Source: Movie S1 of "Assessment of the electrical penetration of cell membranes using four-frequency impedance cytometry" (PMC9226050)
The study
The authors flow single cells of the microalga Euglena gracilis (NIES-48) through a PDMS microchannel (40 µm wide, 35 µm deep in the detection area) over two pairs of coplanar electrodes (each 30 µm wide), and measure impedance at four frequencies at once to study membrane and cell interior.

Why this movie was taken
It shows the measurement in use. Left: microscope recording, captioned as fluorescence video; the source of the fluorescence is not stated. Scale bar 90 µm; channel and electrodes are not labelled. Right: live software display, in volts (0-3), of in-phase and quadrature signals at 500 kHz, 4 MHz, 7 MHz and 10 MHz (eight coloured traces, legend above), in a window about 5 s wide. The recording clock runs from 1:38 to 2:14. Samples were run in PBS; the culture condition of these cells is not stated (the text cites the movie with KH-medium cultures).

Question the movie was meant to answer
How do the positions of cells in the left view relate in time to the eight traces on the right, if at all?

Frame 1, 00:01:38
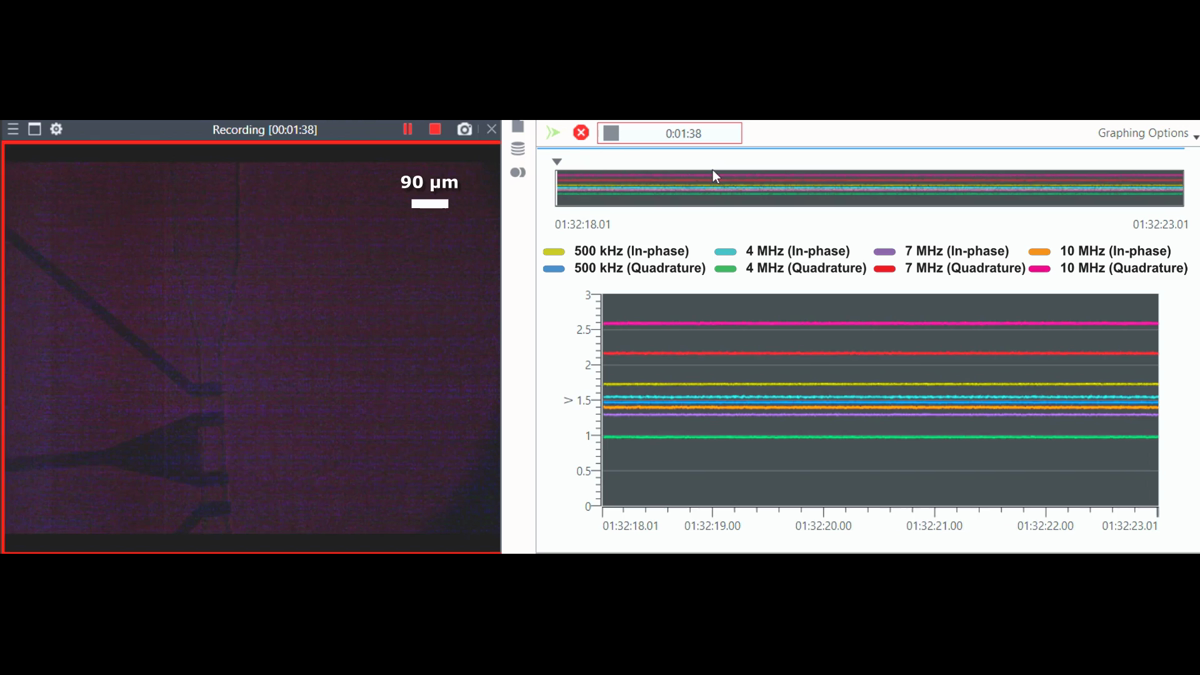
The sensing zone is empty, so the instrument is reading essentially PBS alone. No Euglena cell is discernible in the dim channel or over the dark electrode fingers, and all eight traces run flat through the roughly 5 s window. A weakly fluorescent cell could be missed in this image, but a cell crossing the electrodes should have disturbed the traces.

Euglena gracilis is a motile alga, typically about 50 µm long. Its plasma membrane overlies a flexible pellicle of protein strips, and it encloses conductive cytoplasm, a nucleus, chloroplasts and paramylon granules. Here flow should carry cells single file across the electrodes. Each cell displaces saline and perturbs the current, probably at one electrode pair and then the other.

The thin lipid membrane acts as a capacitor. At 500 kHz it should largely screen the interior, so the signal mainly reflects cell volume and membrane. Toward 10 MHz its impedance falls, and the field increasingly penetrates the cytoplasm and organelles. Cell shape and orientation would matter too.

The different trace levels, from about 1 to 2.6 V, exist without a visible cell, so they are probably circuit and medium offsets. Cellular information should appear as brief departures from these baselines.

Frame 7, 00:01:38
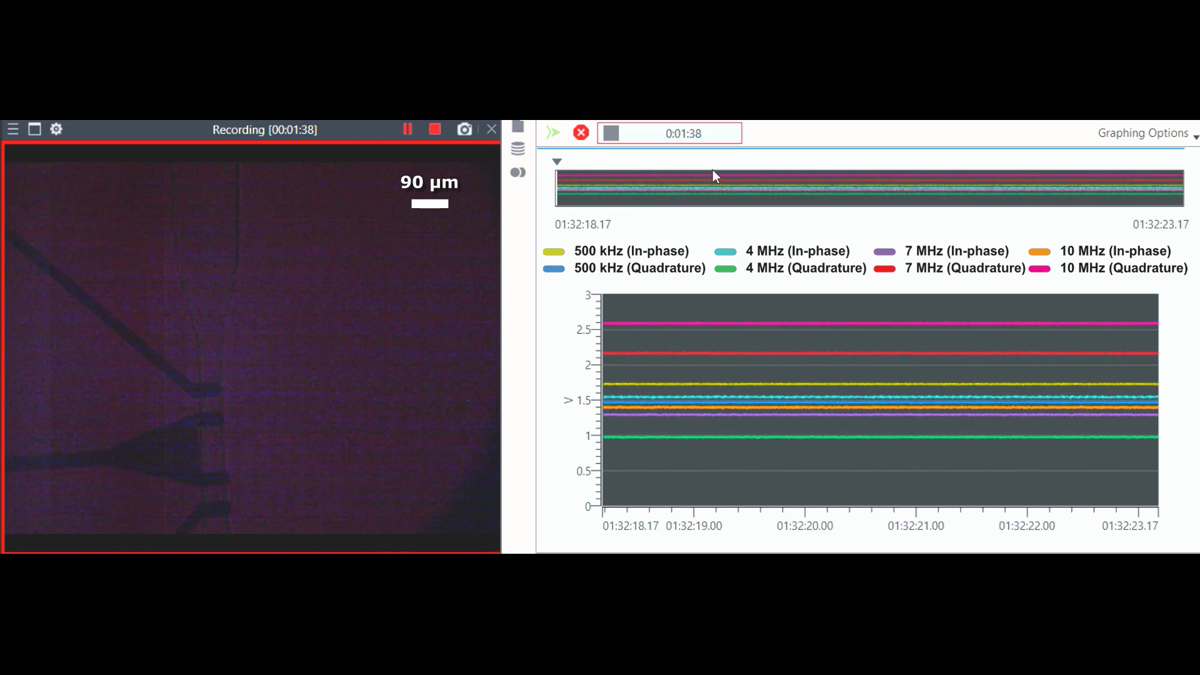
The sensing zone still holds only saline. No Euglena is discernible in the narrowing channel or over the electrode fingers, and all eight traces keep their levels as the plot advances about 0.16 s. The faint flicker of the channel walls is image noise, not a passing cell.

A fast cell could slip between camera frames, but its impedance pulse would stay in the scrolling 5 s record, and none is there. This makes a recent, unseen transit of a large cell unlikely, though a disturbance smaller than the line thickness would be hidden on this 0–3 V scale.

The steady levels also suggest that saline conductivity and the electrode–liquid interface are not drifting noticeably, so a later brief departure at several frequencies would be easier to attribute to a cell. Nothing here yet tests the link between cell position and signal, beyond the match of no visible cell with no pulse.

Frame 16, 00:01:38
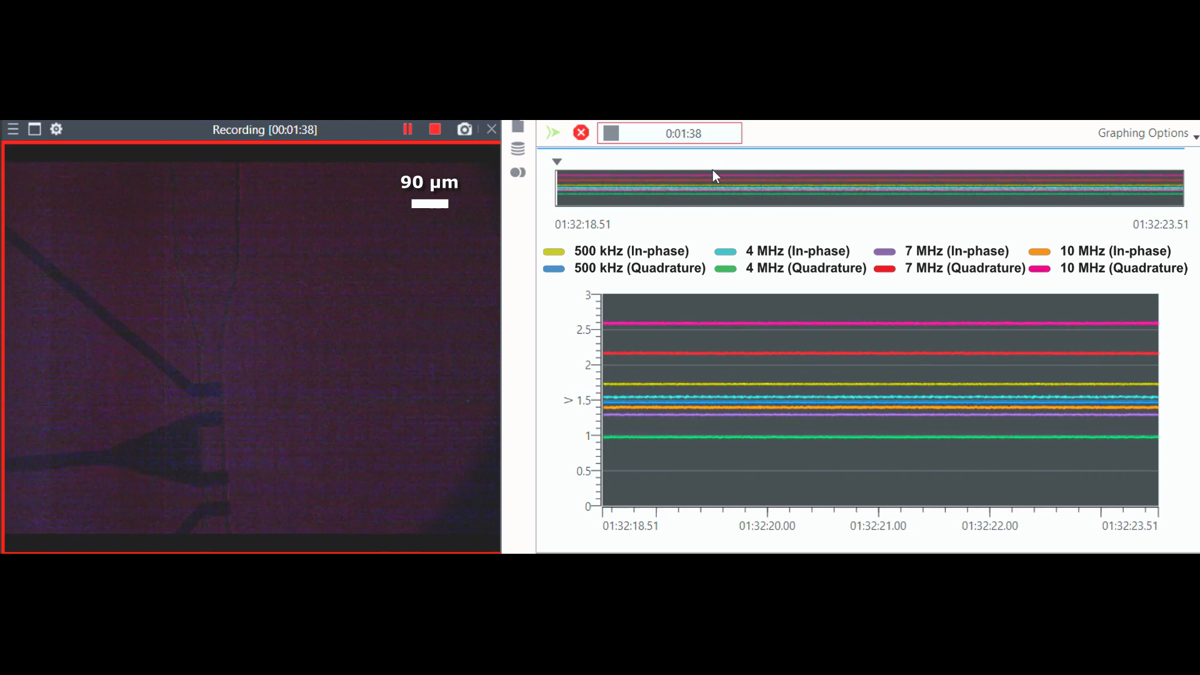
No Euglena has reached the electrodes yet. The channel and the gaps between the electrode fingers show no discernible cell, and all eight traces hold their levels as the plot advances another 0.34 s, so the current still appears to pass through saline alone.

Together with the earlier frames, the record now covers more than 5 s without a visible pulse, which suggests that cells are arriving sparsely. That probably reflects a dilute suspension, though slow flow or cells held up upstream would look the same. Sparse arrival suits single-cell measurement: if two Euglena shared the sensing zone, their volumes and membrane capacitances would add into one disturbance that could not be assigned to either cell.

The interval adds only to the empty-channel baseline; the link between cell position and signal remains untested.

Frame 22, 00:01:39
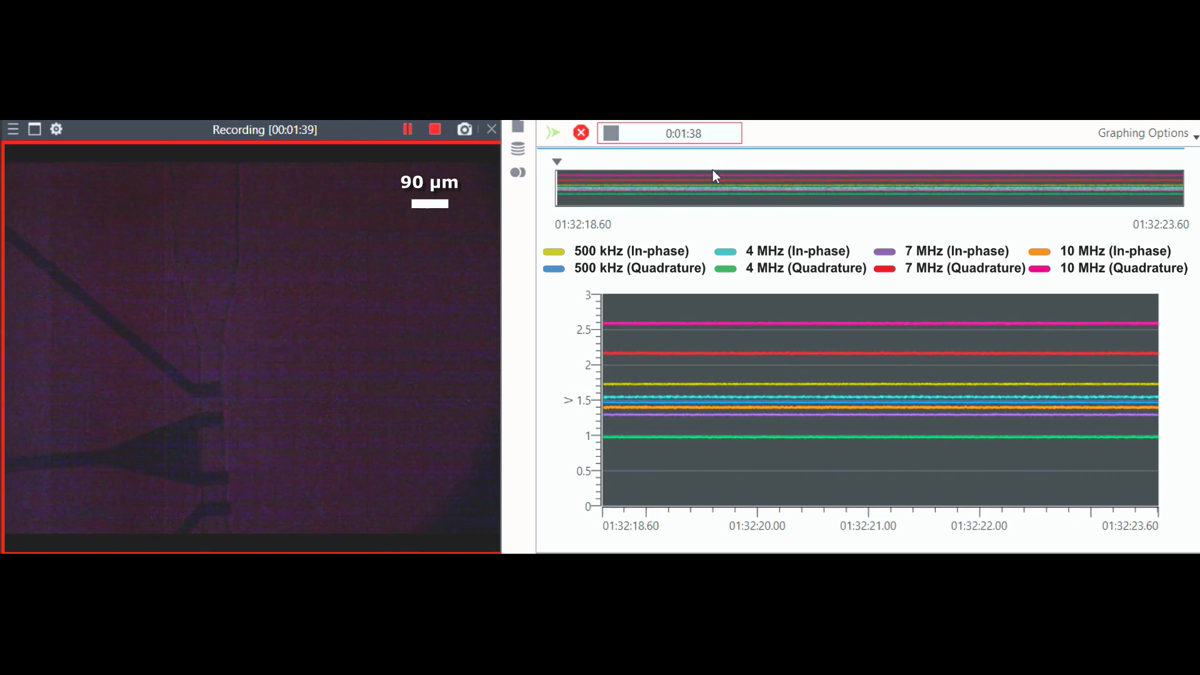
[clock 00:01:39] The electrodes are still reading saline with no Euglena in it. No cell is discernible in the taper leading to the sensing zone or between the electrode fingers, and all eight traces hold their levels as the plot advances just 0.09 s. The system did not visibly change, so this adds only a little to the empty-channel baseline.

The absence of a cell in the taper matters slightly more than the flat traces. A Euglena carried by the flow should pass through there before it displaces saline over the electrodes, so an approaching cell should be seen before its pulse, unless it is too dim or too fast for the camera. The plot refreshes in small steps, so any later match between a cell's position and its pulse may be uncertain by roughly a tenth of a second.

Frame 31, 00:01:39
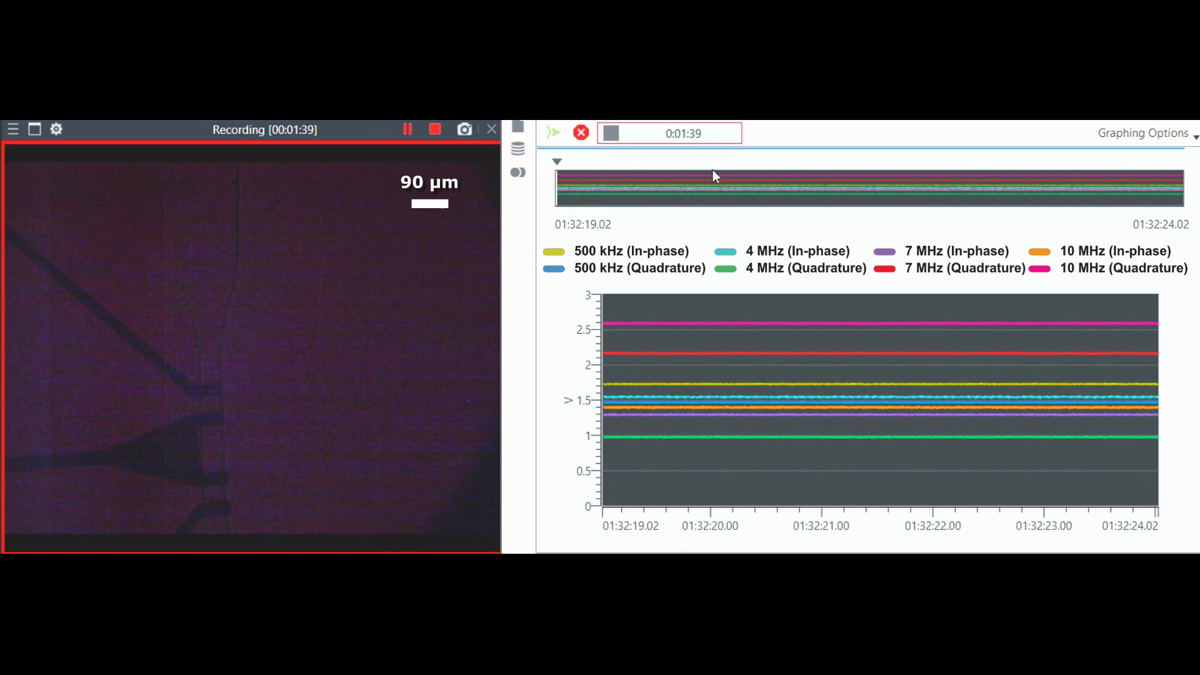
[clock 00:01:39] The sensing zone is still filled with saline alone, and no Euglena has arrived. No cell is discernible in the taper or between the electrode fingers, and all eight traces keep their levels as the plot advances 0.42 s. The system did not visibly change.

The pulse-free record now spans roughly 6 s, which again fits sparse arrival. The low- and high-frequency baselines are equally steady at this scale. That matters because a Euglena's volume and membrane should weigh most at 500 kHz, while its cytoplasm and organelles should contribute more toward 10 MHz, so neither kind of information would have to be read against a visibly wandering baseline.

The plot advances in uneven steps of about 0.09–0.15 s, so the timing uncertainty I gave earlier should be slightly larger, up to about 0.15 s.

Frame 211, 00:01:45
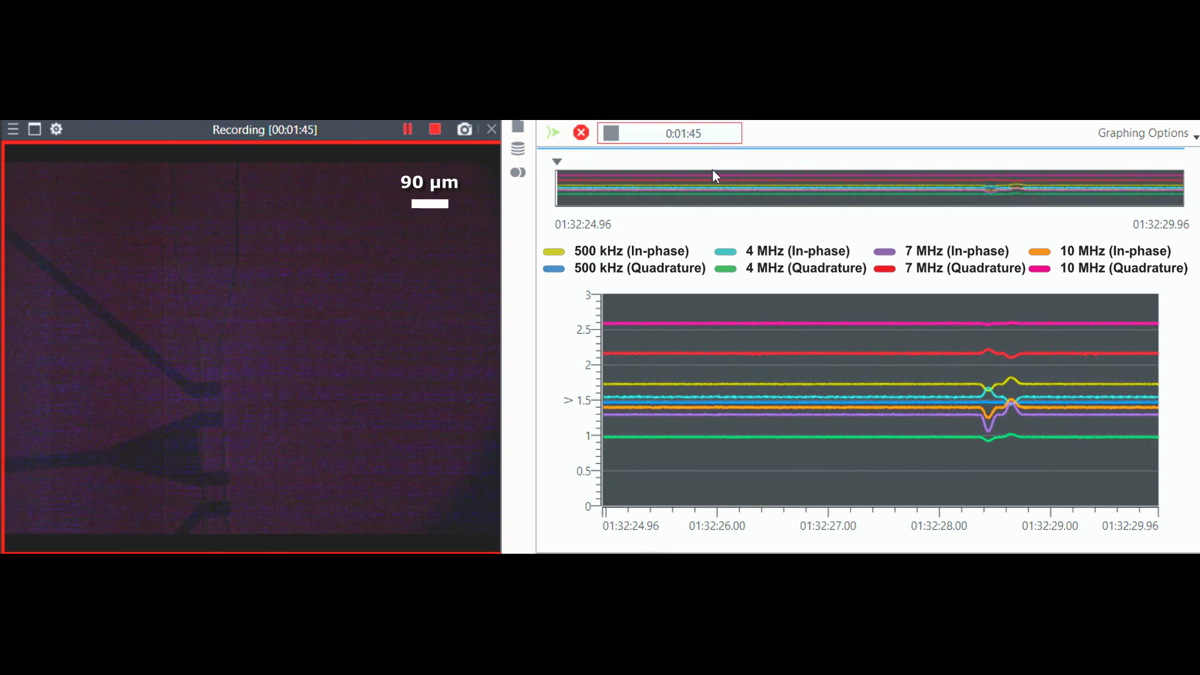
A single Euglena is carried down the taper and over both electrode pairs, giving the first direct match between a cell and a signal. It is long and slender, about 70 µm, with several bright patches that are probably chloroplasts. It turns across the flow upstream, then lines up with the flow as the taper stretches the stream. While it is still above the first electrode finger the traces stay flat. The first lobe, near 28.4 s on the plot clock, is drawn as the cell passes the first pair, and the opposite lobe, near 28.7 s, appears just after it passes the second. The cell displaces saline at one pair and then at the other, and the reversal fits a differential circuit.

The pairs lie about 0.22 mm apart, so the 0.2 s between lobes means about 1 mm/s, twice its approach speed of about 0.5 mm/s. Euglena swims far more slowly, so flow carried it.

The lobes coincide across frequencies. The 7 MHz in-phase trace moves most, while 500 kHz quadrature stays flat. Without calibration, size and sign cannot be assigned to membrane or cytoplasm, because circuit phase and gain also set them. The channel is empty again and all traces have recovered.

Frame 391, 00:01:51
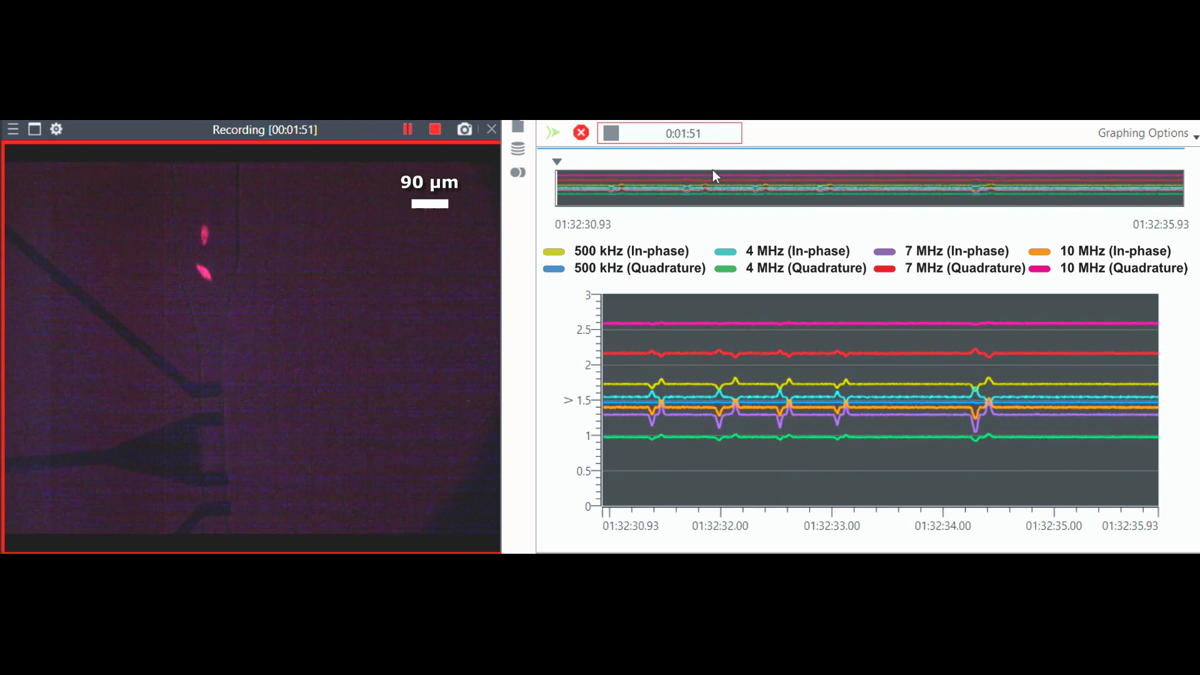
Flow now brings Euglena in quick succession: five cross the electrodes one after another within about 3 s, and two more are approaching. Each crossing leaves its own two-lobed disturbance, near 31.4, 32.0, 32.5, 33.1 and 34.3 s, within about 0.1 s of the cell passing each pair, and always with the same lobe order. When one cell is between the pairs another is sometimes already in the wider channel, and it adds no visible signal, so fluorescence in view does not itself move the traces.

The cells differ. One stays compact, about 35 µm, while others are 50–60 µm spindles, and they cross at about 1.5–3 mm/s. Their 7 MHz in-phase first lobes range from about 0.11 to 0.23 V, which may reflect volume, orientation or height above the electrodes.

Of the two still approaching, the leading cell tumbles through about half a turn beside the channel wall, while the trailing one stays aligned near the midline. Shear near the wall probably turns the first, since its rotation has the expected direction, though swimming could contribute. It speeds up from roughly 0.25 to 0.6 mm/s as it moves inward. The two are now about 90 µm apart, closer than the electrode pairs, so their signals could overlap unless the taper spreads them.

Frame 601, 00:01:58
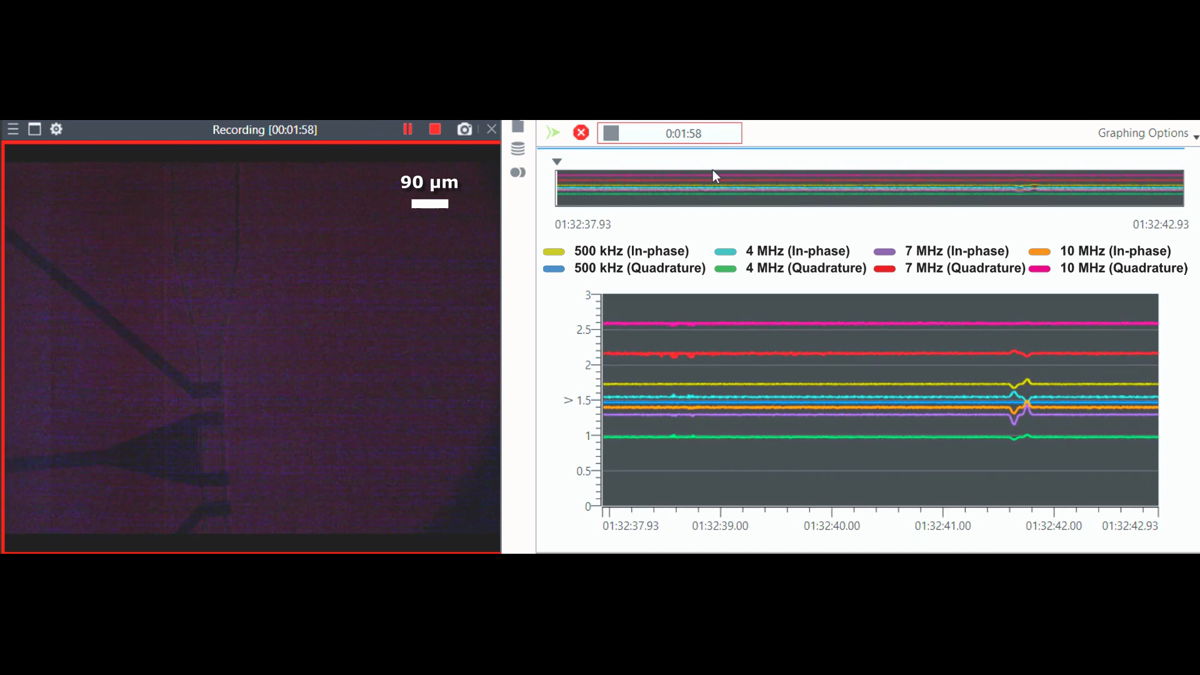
The two Euglena that were approaching together cross the electrodes one behind the other, and their signals stay separable. The taper spreads them from about 90 to about 160 µm or more, because the leading cell accelerates first. The leader gives lobes near 36.4 and 36.5 s, and the follower near 36.7 and 36.9 s, so four lobes alternate in direction with little room between them. Both travel at about 1.3 mm/s and have similar outlines, yet the follower's 7 MHz in-phase lobes are roughly half as large again. Height above the electrodes or internal composition could explain this; length in the image does not.

Later a single, slender cell of about 65 µm comes through the wider channel at roughly 0.5 mm/s, aligns with the flow in the taper and crosses at about 2 mm/s. Its lobes, near 41.6 and 41.7 s, follow its image by about 0.1 s, the longest lag so far. The same flow passing through a narrower section explains the speeding up. Saline then refills the sensing zone.

Between these transits, a ragged disturbance near 38.6–38.7 s appears mainly in 7 MHz quadrature and hardly at 500 kHz. No cell is in view then, and its dips point the same way, so electrical interference is likelier than an intact cell.

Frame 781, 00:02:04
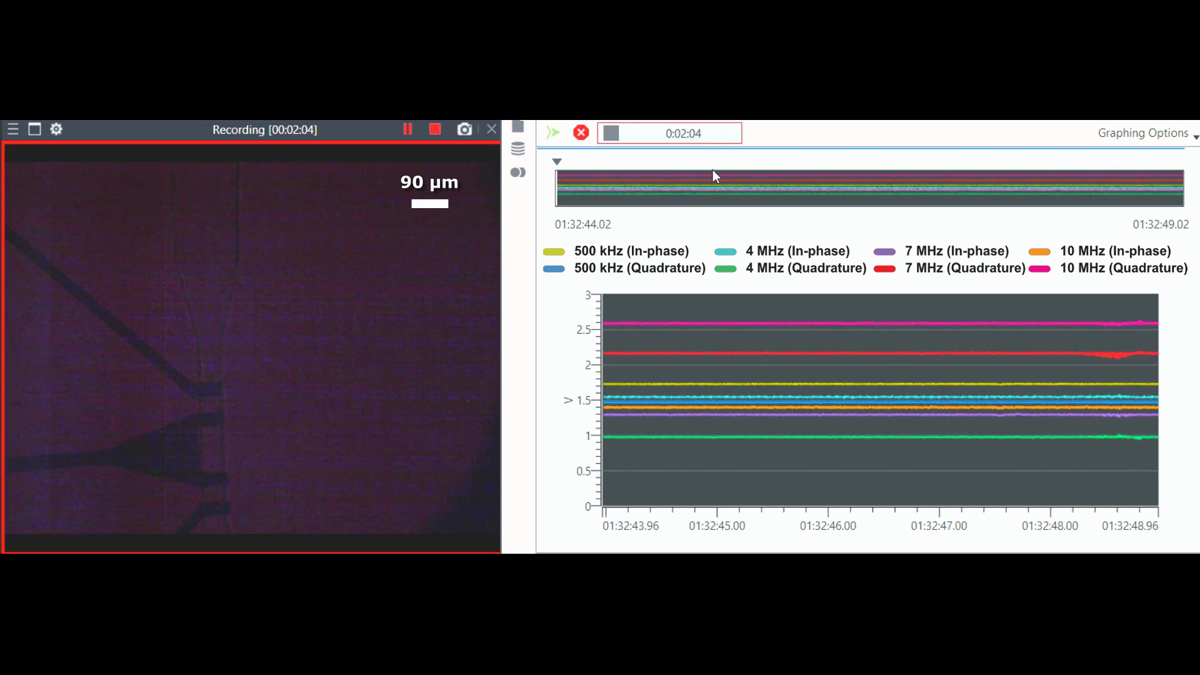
Saline fills the sensing zone for this entire interval, with no Euglena crossing. The plot record is unbroken and holds no two-lobed transit, and no cell is discernible in the wider channel, in the taper or between the electrode fingers. After the quick succession of transits around 1:46–1:52, this lull of 6 s or more shows that cells arrive irregularly.

The disturbance near 48.3–48.7 s is therefore unlikely to be a cell. It swells gradually, mainly as a ragged, downward thickening of 7 MHz quadrature, with only traces at 4 and 10 MHz and a slight reversal at its end. A Euglena displacing saline should change 500 kHz in-phase, as the 41.6 s event did, yet that trace stays flat. The resemblance to the ragged 38.6 s event favours recurring electrical interference, though its source is unknown.

A barely resolved wiggle in 7 MHz in-phase near 47.5 s could be a small particle too dim to see.

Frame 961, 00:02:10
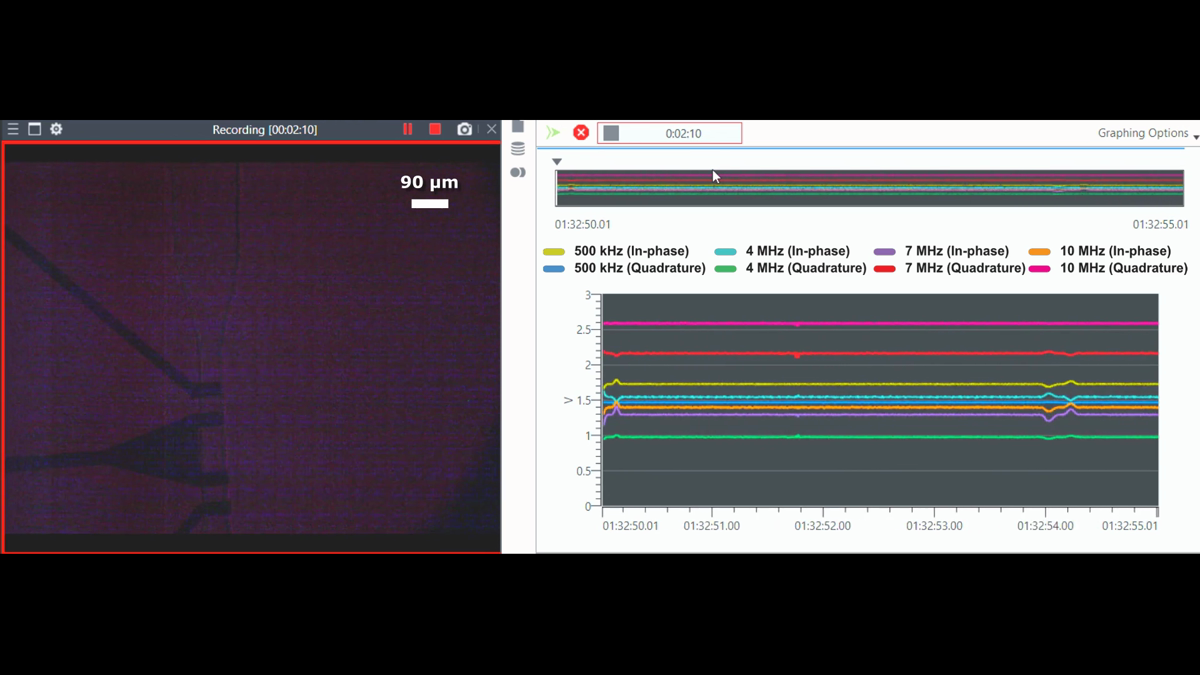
Two Euglena are carried over the electrodes about 4 s apart, and both match a two-lobed signal. The first is a dim, compact spot of about 30 µm, perhaps a small, tilted or defocused cell. It passes the pairs at about 1.8 mm/s, with lobes near 50.0 and 50.1 s. The second is a bright spindle of about 60 µm. It drifts at only about 0.2 mm/s beside one wall of the wider channel, tumbling in the direction expected from wall shear, then moves inward, aligns in the taper and crosses at about 1.1 mm/s.

For this second cell the display order is clear. Its fluorescence lies just past the first pair while the plot is still flat at 53.95 s; as it nears the second pair only the first lobe, at 54.0 s, is drawn; and once it is gone the opposite lobe stands at 54.2 s. The plot therefore trails the image by up to about 0.1 s.

The smaller-looking, faster cell gave the larger lobes, so outline alone does not set the signal. The slower cell may have travelled near the channel roof, where both flow and field should be weaker.

The 51.8 s spike, mainly 7 MHz quadrature with flat 500 kHz, occurs with no cell in view and again resembles interference. Saline then refills the sensing zone and the traces recover.

